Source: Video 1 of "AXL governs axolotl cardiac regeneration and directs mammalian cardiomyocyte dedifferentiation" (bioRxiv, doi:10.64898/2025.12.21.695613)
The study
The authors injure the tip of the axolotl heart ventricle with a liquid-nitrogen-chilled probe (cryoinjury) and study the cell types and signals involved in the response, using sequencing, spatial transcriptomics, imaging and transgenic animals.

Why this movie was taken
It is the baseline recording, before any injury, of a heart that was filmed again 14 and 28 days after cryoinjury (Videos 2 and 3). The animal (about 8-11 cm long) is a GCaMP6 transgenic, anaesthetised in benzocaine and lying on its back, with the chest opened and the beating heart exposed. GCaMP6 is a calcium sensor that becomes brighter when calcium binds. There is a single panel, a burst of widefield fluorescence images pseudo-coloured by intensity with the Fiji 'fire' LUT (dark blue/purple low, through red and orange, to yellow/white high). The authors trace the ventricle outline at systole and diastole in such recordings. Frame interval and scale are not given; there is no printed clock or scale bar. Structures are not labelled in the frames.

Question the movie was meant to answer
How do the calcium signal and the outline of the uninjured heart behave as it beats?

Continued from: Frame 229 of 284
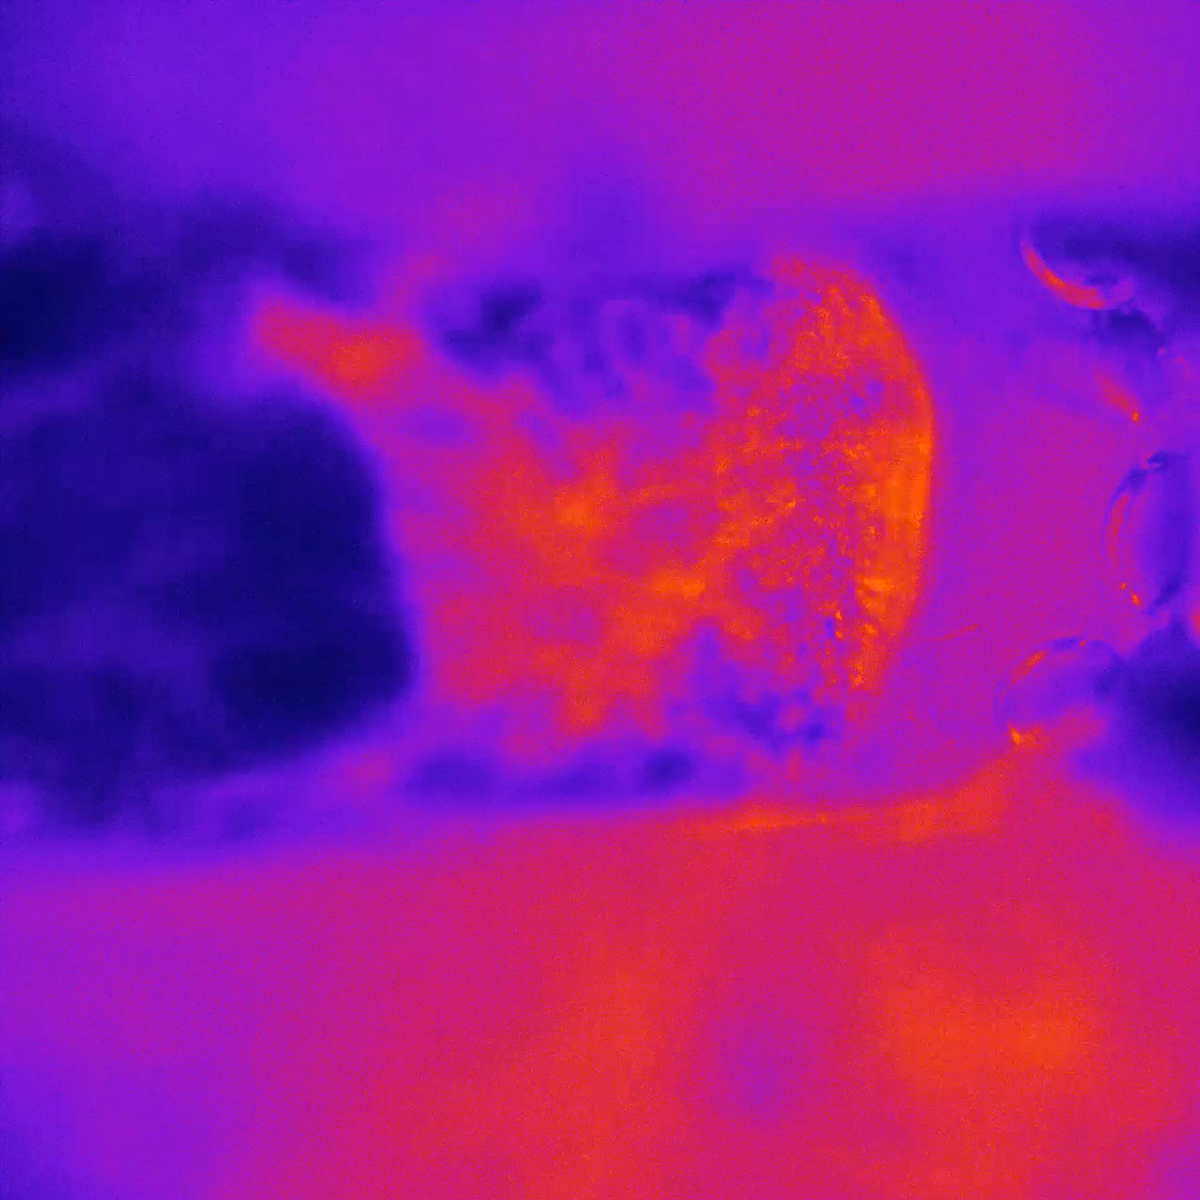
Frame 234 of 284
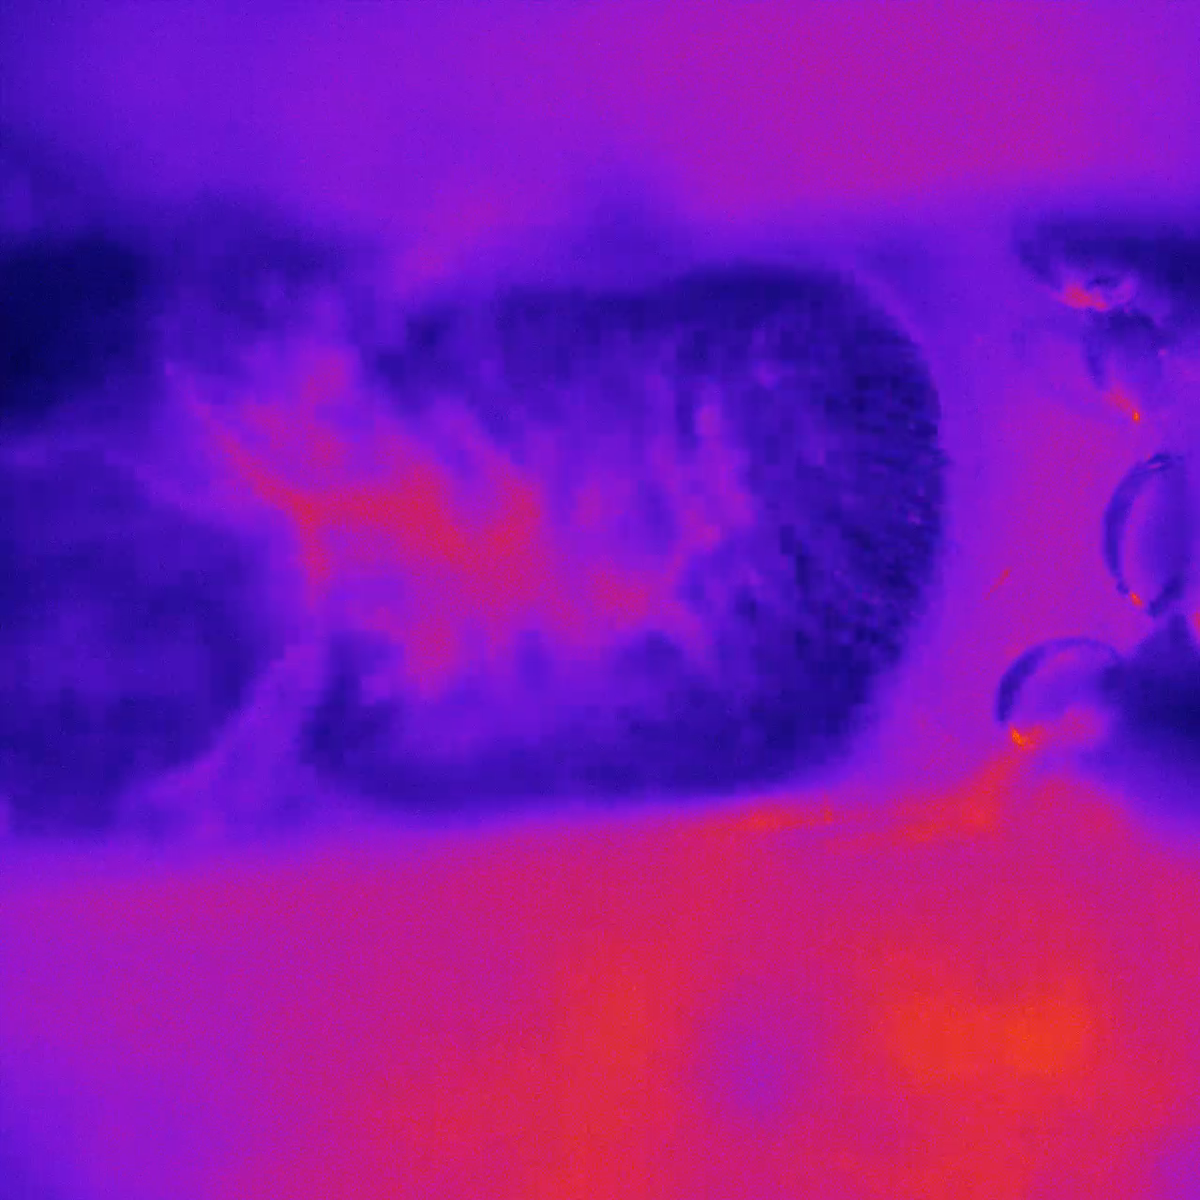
The ventricle passes through rapid early filling to near-full relaxation, matching the stage two beats (about 108 frames) earlier. It lengthens by roughly a fifth over about three frames, mostly as the basal edge retreats, then changes little in the last two. Most visible lengthening is therefore early, fitting a relaxed wall that accepts atrial blood readily, while the presumed atrium shrinks and lightens. Atrial contraction could help, but no distinct atrial calcium rise separates it from passive emptying.

The flank patches join first, then dark grains sweep through the apical half, turning its late-bright rim into some of the darkest myocardium. Falling calcium permits this relaxation, but such a rapid reversal probably also needs absorbing blood in the trabecular spaces. Any blood-free compact layer must be thin, since the darkness now reaches almost to the border.

The remaining central signal joins the fading outflow strip in one oblique band. Some of what I called basal-central ventricular muscle may therefore be outflow-tract root, or thicker muscle there.

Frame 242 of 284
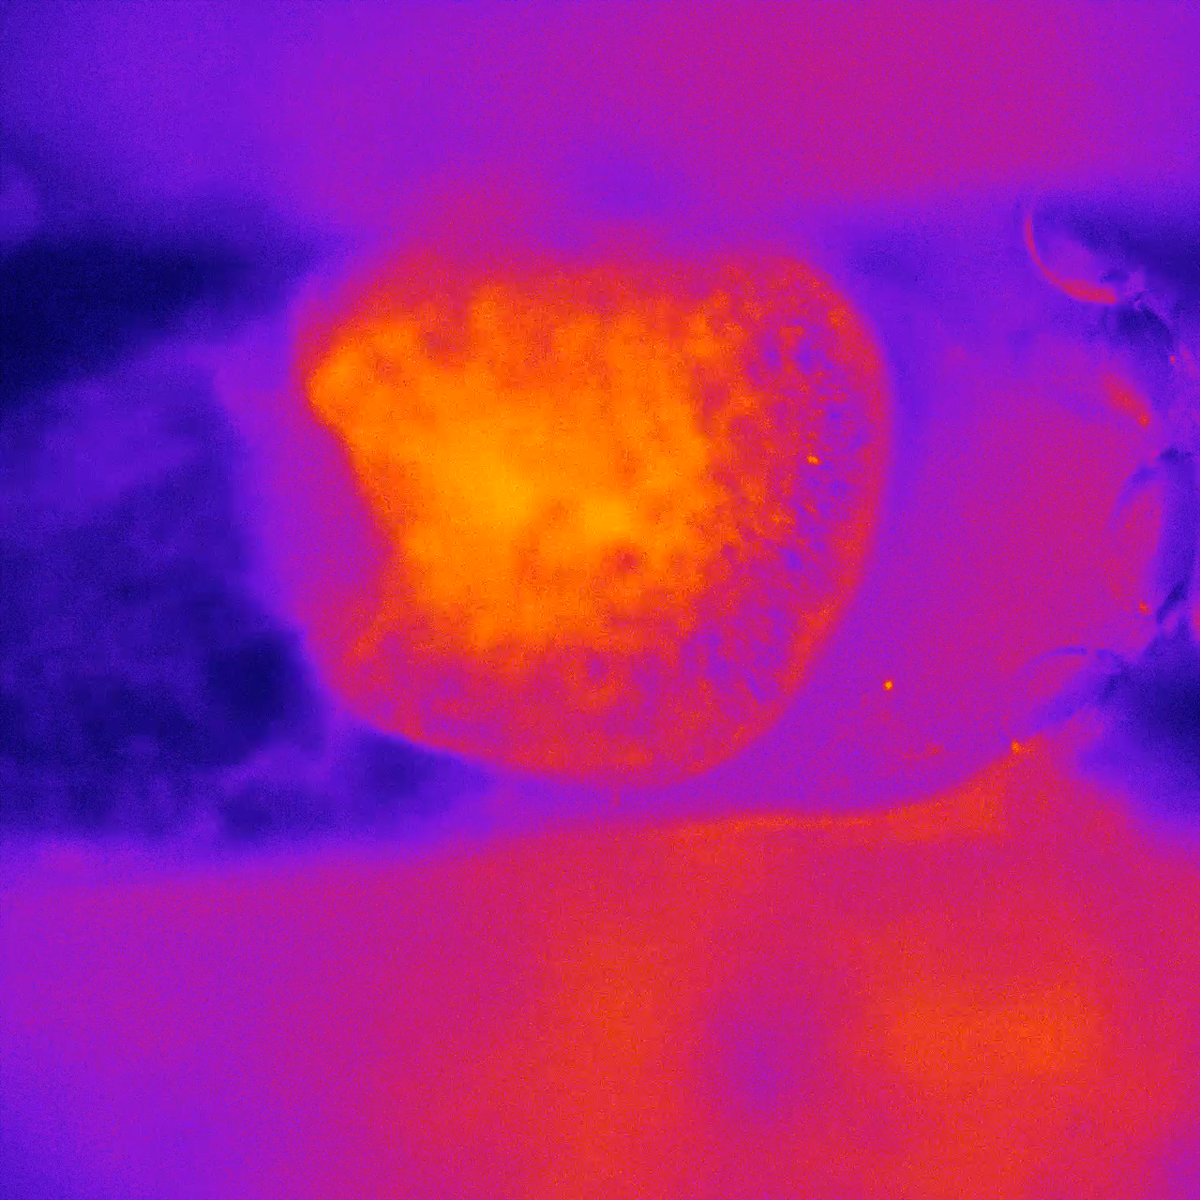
The ventricle leaves its relaxed state and fires its fifth visible upstroke, about 53 frames after the last. GCaMP6 signal changes in two steps. The dark flanks lighten first while the central band fades, so this early evening-out is probably blood redistribution or tilt rather than calcium release. Central signal then climbs, gently at first and faster with each frame, as expected when a spreading action potential opens L-type channels.

Central muscle and the flank beside the outflow strip brighten most, while the body-wall flank and apex lag as before. The apical muscle, however, now forms a brightening mesh around dark grains, inside a thin bright rim. These myocytes are therefore already activated around spaces that probably still hold blood, so part of the apical lag is optical.

The outflow root moves apexward and the free border baseward from just before the rise and through it, so the two ends approach each other and the chamber loses about a tenth of its length. Early contraction is the likely cause, with rounding or tilt contributing.

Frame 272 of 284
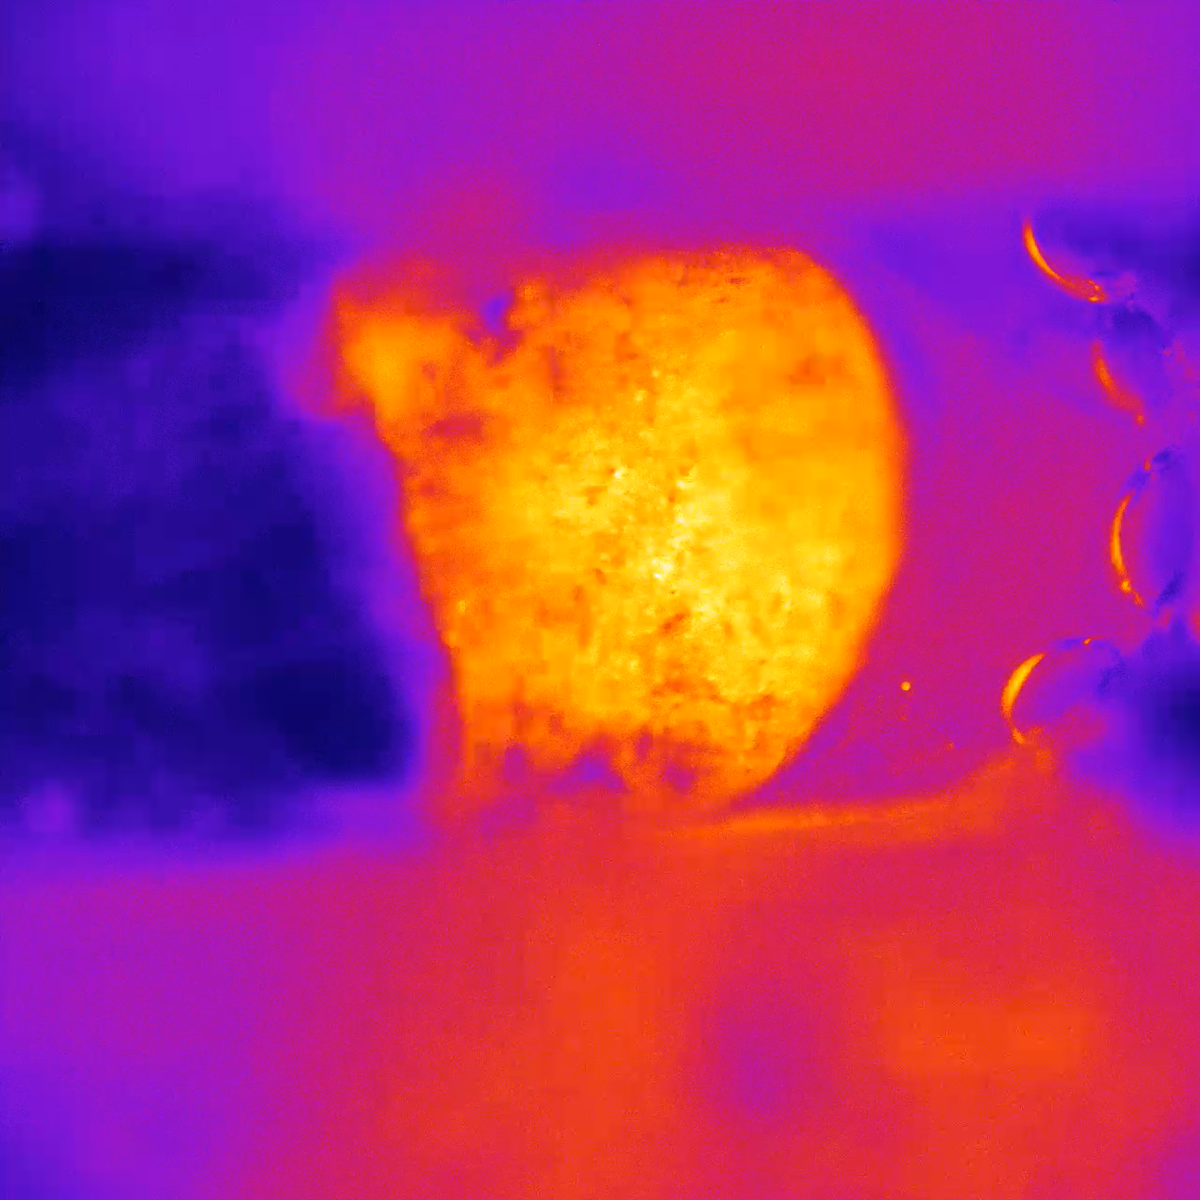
The ventricle completes its fifth visible upstroke and contracts to late systole, about 53 frames after the last beat, so pacing remains steady. GCaMP6 is near the top of its range within five frames and starts falling by about ten frames later, just as base-apex length reaches its minimum, roughly a fifth shorter. Nearly half of that shortening came with the rise itself, so crossbridges were recruited as calcium bound troponin, not only after the peak.

The free border then swings apexward ahead of the base, and the outline lengthens again by about a sixth before the basal edge follows and the presumed atrium expands and darkens. The heart as a whole is shifting apexward and probably tilting, which may help the atrium refill, so I would not read the later basal movement as simple ejection.

Dark flecks near the apex at peak calcium are left behind by the advancing free border, with smooth bright wall appearing beyond them. This fits the apex rolling into view better than blood being squeezed out at this late stage. Dark patches meanwhile appear on both flanks before the base retreats, so fresh atrial inflow is unlikely; early local calcium removal, residual blood or tilt against the body wall remain possible.

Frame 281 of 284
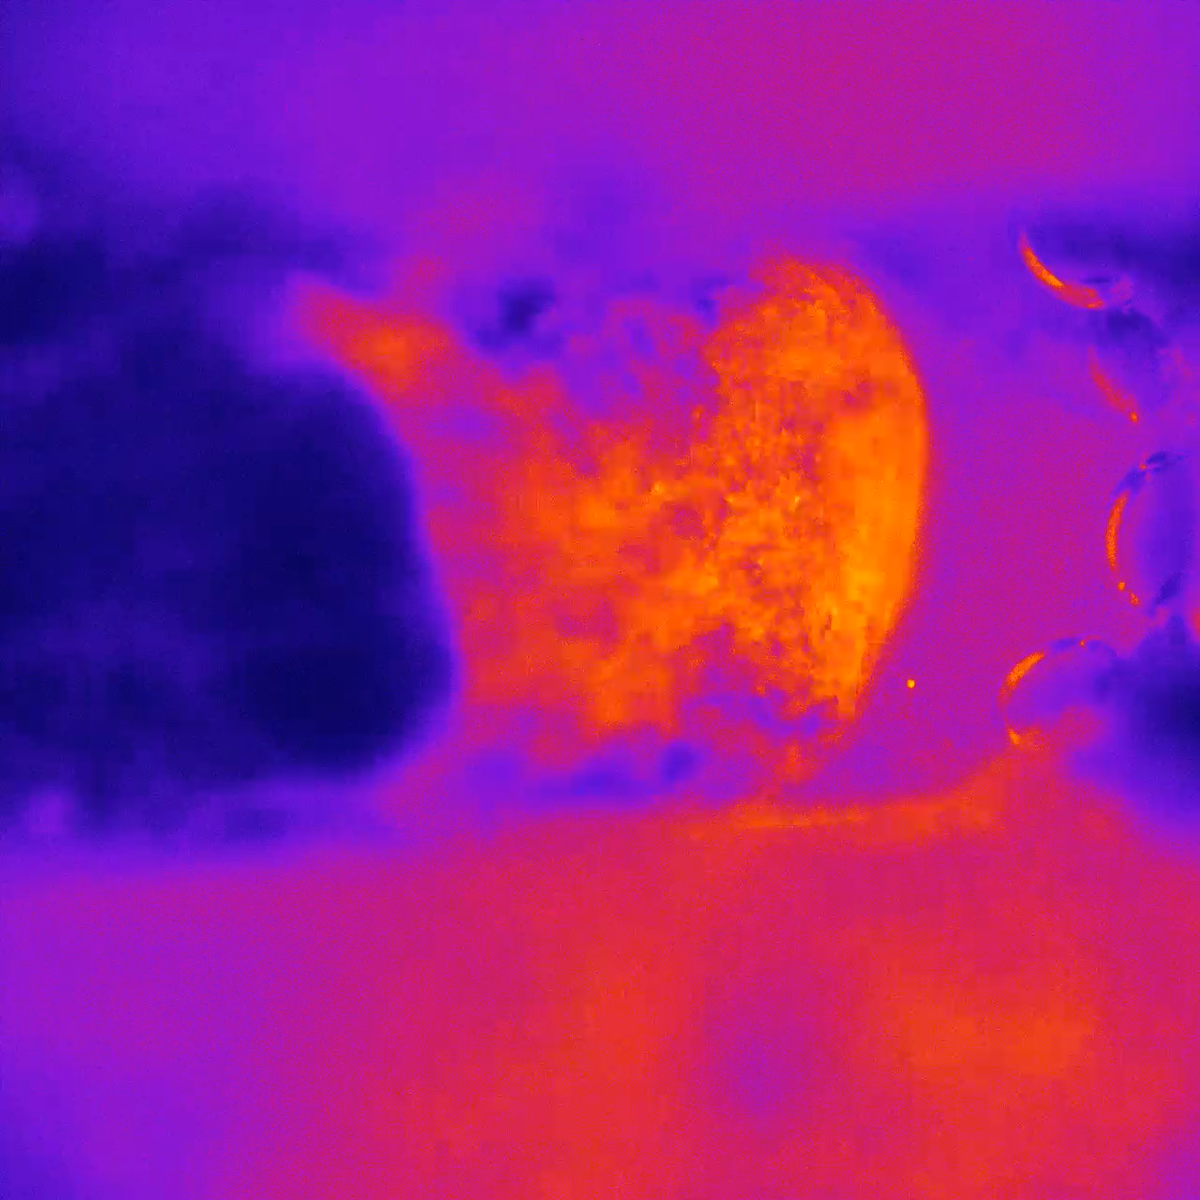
The ventricle ends its sixth visible systole and is just starting to fill, about 53 frames after the same stage of the last beat. GCaMP6 signal declines gradually for seven frames while the base and free border still drift apexward together, then falls steeply over the last two as the basal edge begins to retreat.

The flank beside the outflow strip again loses signal first, behind the same sharp, grainy edge and before that retreat. By the end, both flanks and the base are dim, yet the chamber has barely lengthened, and the presumed atrium is still very dark, though rounder. I therefore probably gave atrial inflow too much weight in the late collapse: falling calcium, with residual blood re-entering trabeculae as they relax, could explain much of it. The apical rim and outflow strip again dim late.

Across the recording, contraction begins along with the calcium rise, and calcium has fallen by about two thirds before the chamber starts to lengthen, giving the baseline for the injured heart.

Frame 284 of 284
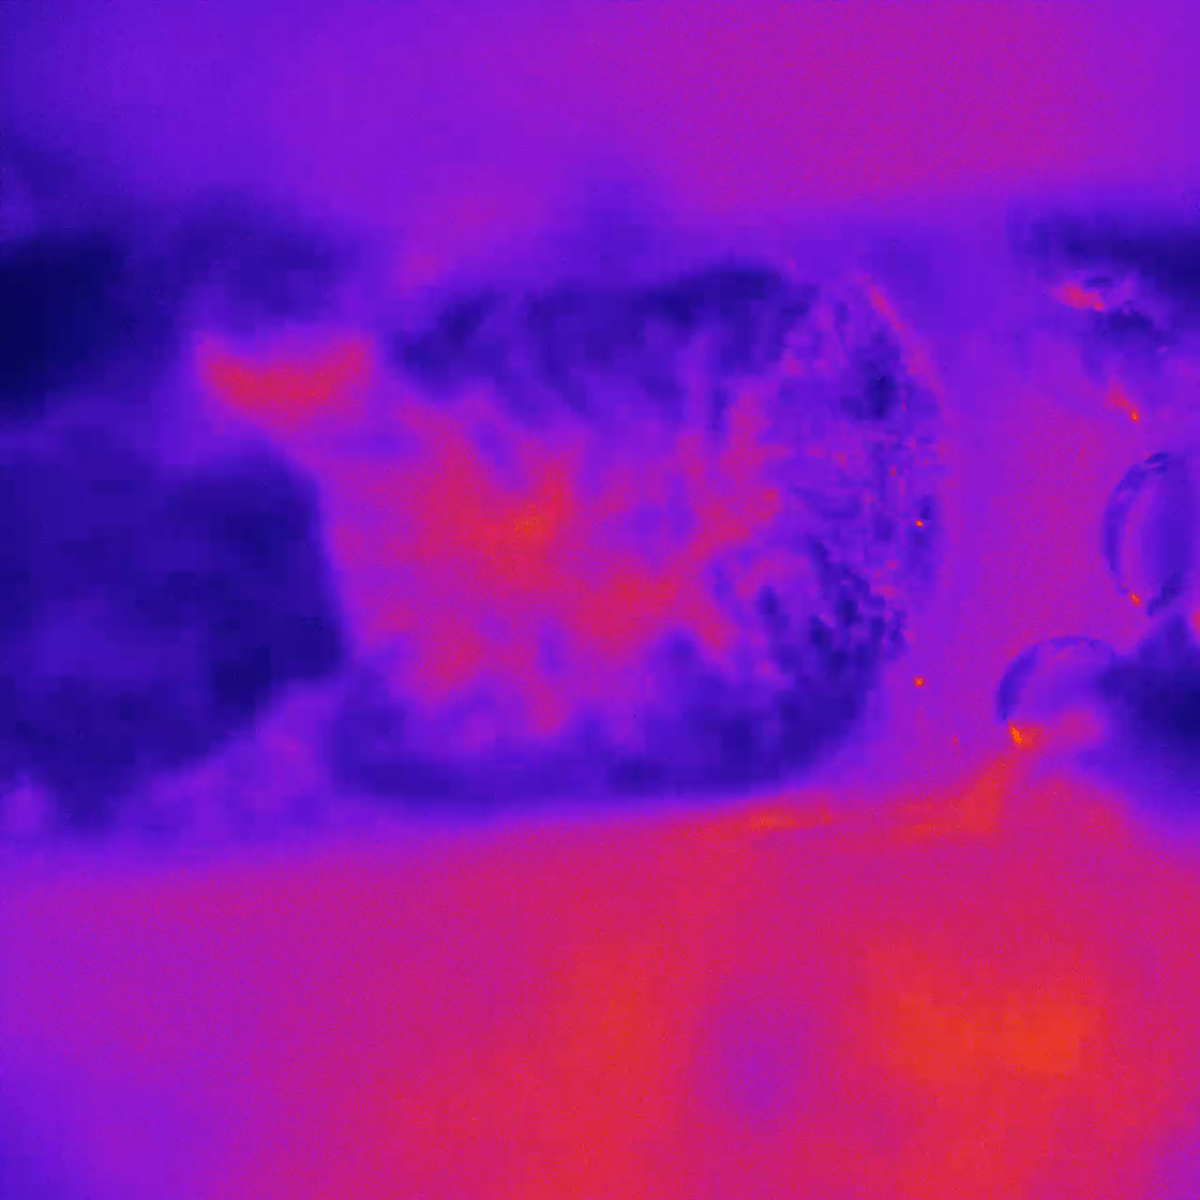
The ventricle fills rapidly as its myocytes relax, and the recording ends before the next upstroke. It lengthens by about a quarter in three frames, mostly because the basal edge retreats, while the presumed atrium shrinks and lightens. This is where atrial inflow becomes convincing. Apical GCaMP6 signal has already dropped clearly in the first frame, when lengthening is still small, so falling calcium probably permits the stretch.

Dark grains then overtake the apex until much of it is dimmer than the neighbouring body tissue, as expected if blood fills and shades the trabecular spaces. The earlier collapse and this deeper darkening are therefore probably two overlapping steps: calcium removal first, inflow second. A thin, paler rim still borders the darkest apical muscle, probably outer wall seen edge-on.

The presumed outflow strip dims least and is drawn baseward, again fitting later activation; in axolotls the conus contracts after the ventricle (PMC9705478). For comparison after injury, outline reports filling more reliably here than fluorescence, which mixes calcium with blood absorption.

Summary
The axolotl ventricle works as an electrically coupled, spongy pump: excitation raises myocyte calcium, crossbridges shorten the wall, and calcium removal lets it relax and refill. The movie opens with calcium high but already falling (frame 1). It then shows five upstrokes (near frames 29, 82, 136, 189 and 242) and six relaxations (near 16, 69, 122, 176, 229 and 281), about 53 frames apart.

Each time, most of the GCaMP6 rise takes about nine frames, the signal stays high for about fourteen, then declines gradually before a final collapse. The chamber shortens and narrows as calcium rises; a second shortening near the end of the bright phase comes with sideways spread and is probably partly rotation. The presumed atrium then enlarges as the heart shifts apexward, and shrinks as the ventricle lengthens by at least a quarter. Filling takes only about six frames, and the next upstroke follows almost at once.

Dark grains and patches appear during relaxation and filling, probably blood in trabecular spaces absorbing light. Calcium removal and blood entry therefore overlap, and the movie ends in rapid filling (frame 284).

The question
The movie answers this partly: clearly for timing and regularity, less so for regional calcium and pumping strength. In the uninjured heart, nearly the whole ventricle brightens on every beat. Shortening starts with the calcium rise: the chamber is already about a tenth shorter with calcium half risen (29, 82, 136, 189 and 242), and roughly half to two thirds of the shortening is done when calcium nears its maximum. Calcium then falls by about two thirds before lengthening begins (69, 229 and 281, then 126, 234 and 284). Frames 69 and 229, three beats apart, are nearly identical, so the cycle is very reproducible.

The outline changes visibly, but translation and probable tilt make it an imperfect measure of volume: late in systole it shortens while the visible wall texture stretches by roughly a tenth. Without a frame interval or scale, heart rate and absolute size are unknown. Blood shading and near-maximal display intensity limit amplitude and conduction measurements. Benzocaine may also matter: in other axolotls it was accompanied by about 43 beats per minute, against 22 in resting, unanaesthetised animals (PMC9705478), which could shorten the pause before each beat. Recovery after injury cannot be judged here.

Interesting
1. The flank beside the outflow strip dims before the base retreats, behind a sharp, grainy edge (69, 176, 229). Its myocytes may clear calcium early, or residual blood may enter trabeculae that relax early. I am confident of the pattern, but unsure of the cause. Voltage mapping with motion stopped by blebbistatin and clear perfusate would separate them.

2. Dark grains crowd the apical muscle at full relaxation and lose most of their contrast during the upstroke, inside a thin paler or brighter rim (136, 284). They could report trabecular filling and emptying, but brightening myocytes may also hide them, and later the apex seems to roll into view. The rim is probably wider than the compact layer, about 16 µm in axolotls (PMC9705478), so it may be outer wall seen edge-on. I am moderately confident. A calcium-insensitive red reporter, labelled plasma or a saline flush would test this, followed by histology of the same wall.

3. The presumed outflow strip stays bright after adjoining basal muscle dims (69, 229, 284). This could mean later activation or a longer transient, perhaps supporting late outflow; the axolotl conus does contract after the ventricle (PMC9705478). I am confident of the late dimming, but less of the anatomy; the strip's onset is not cleanly resolved. Faster imaging with simultaneous voltage recording and anatomical labelling would decide.

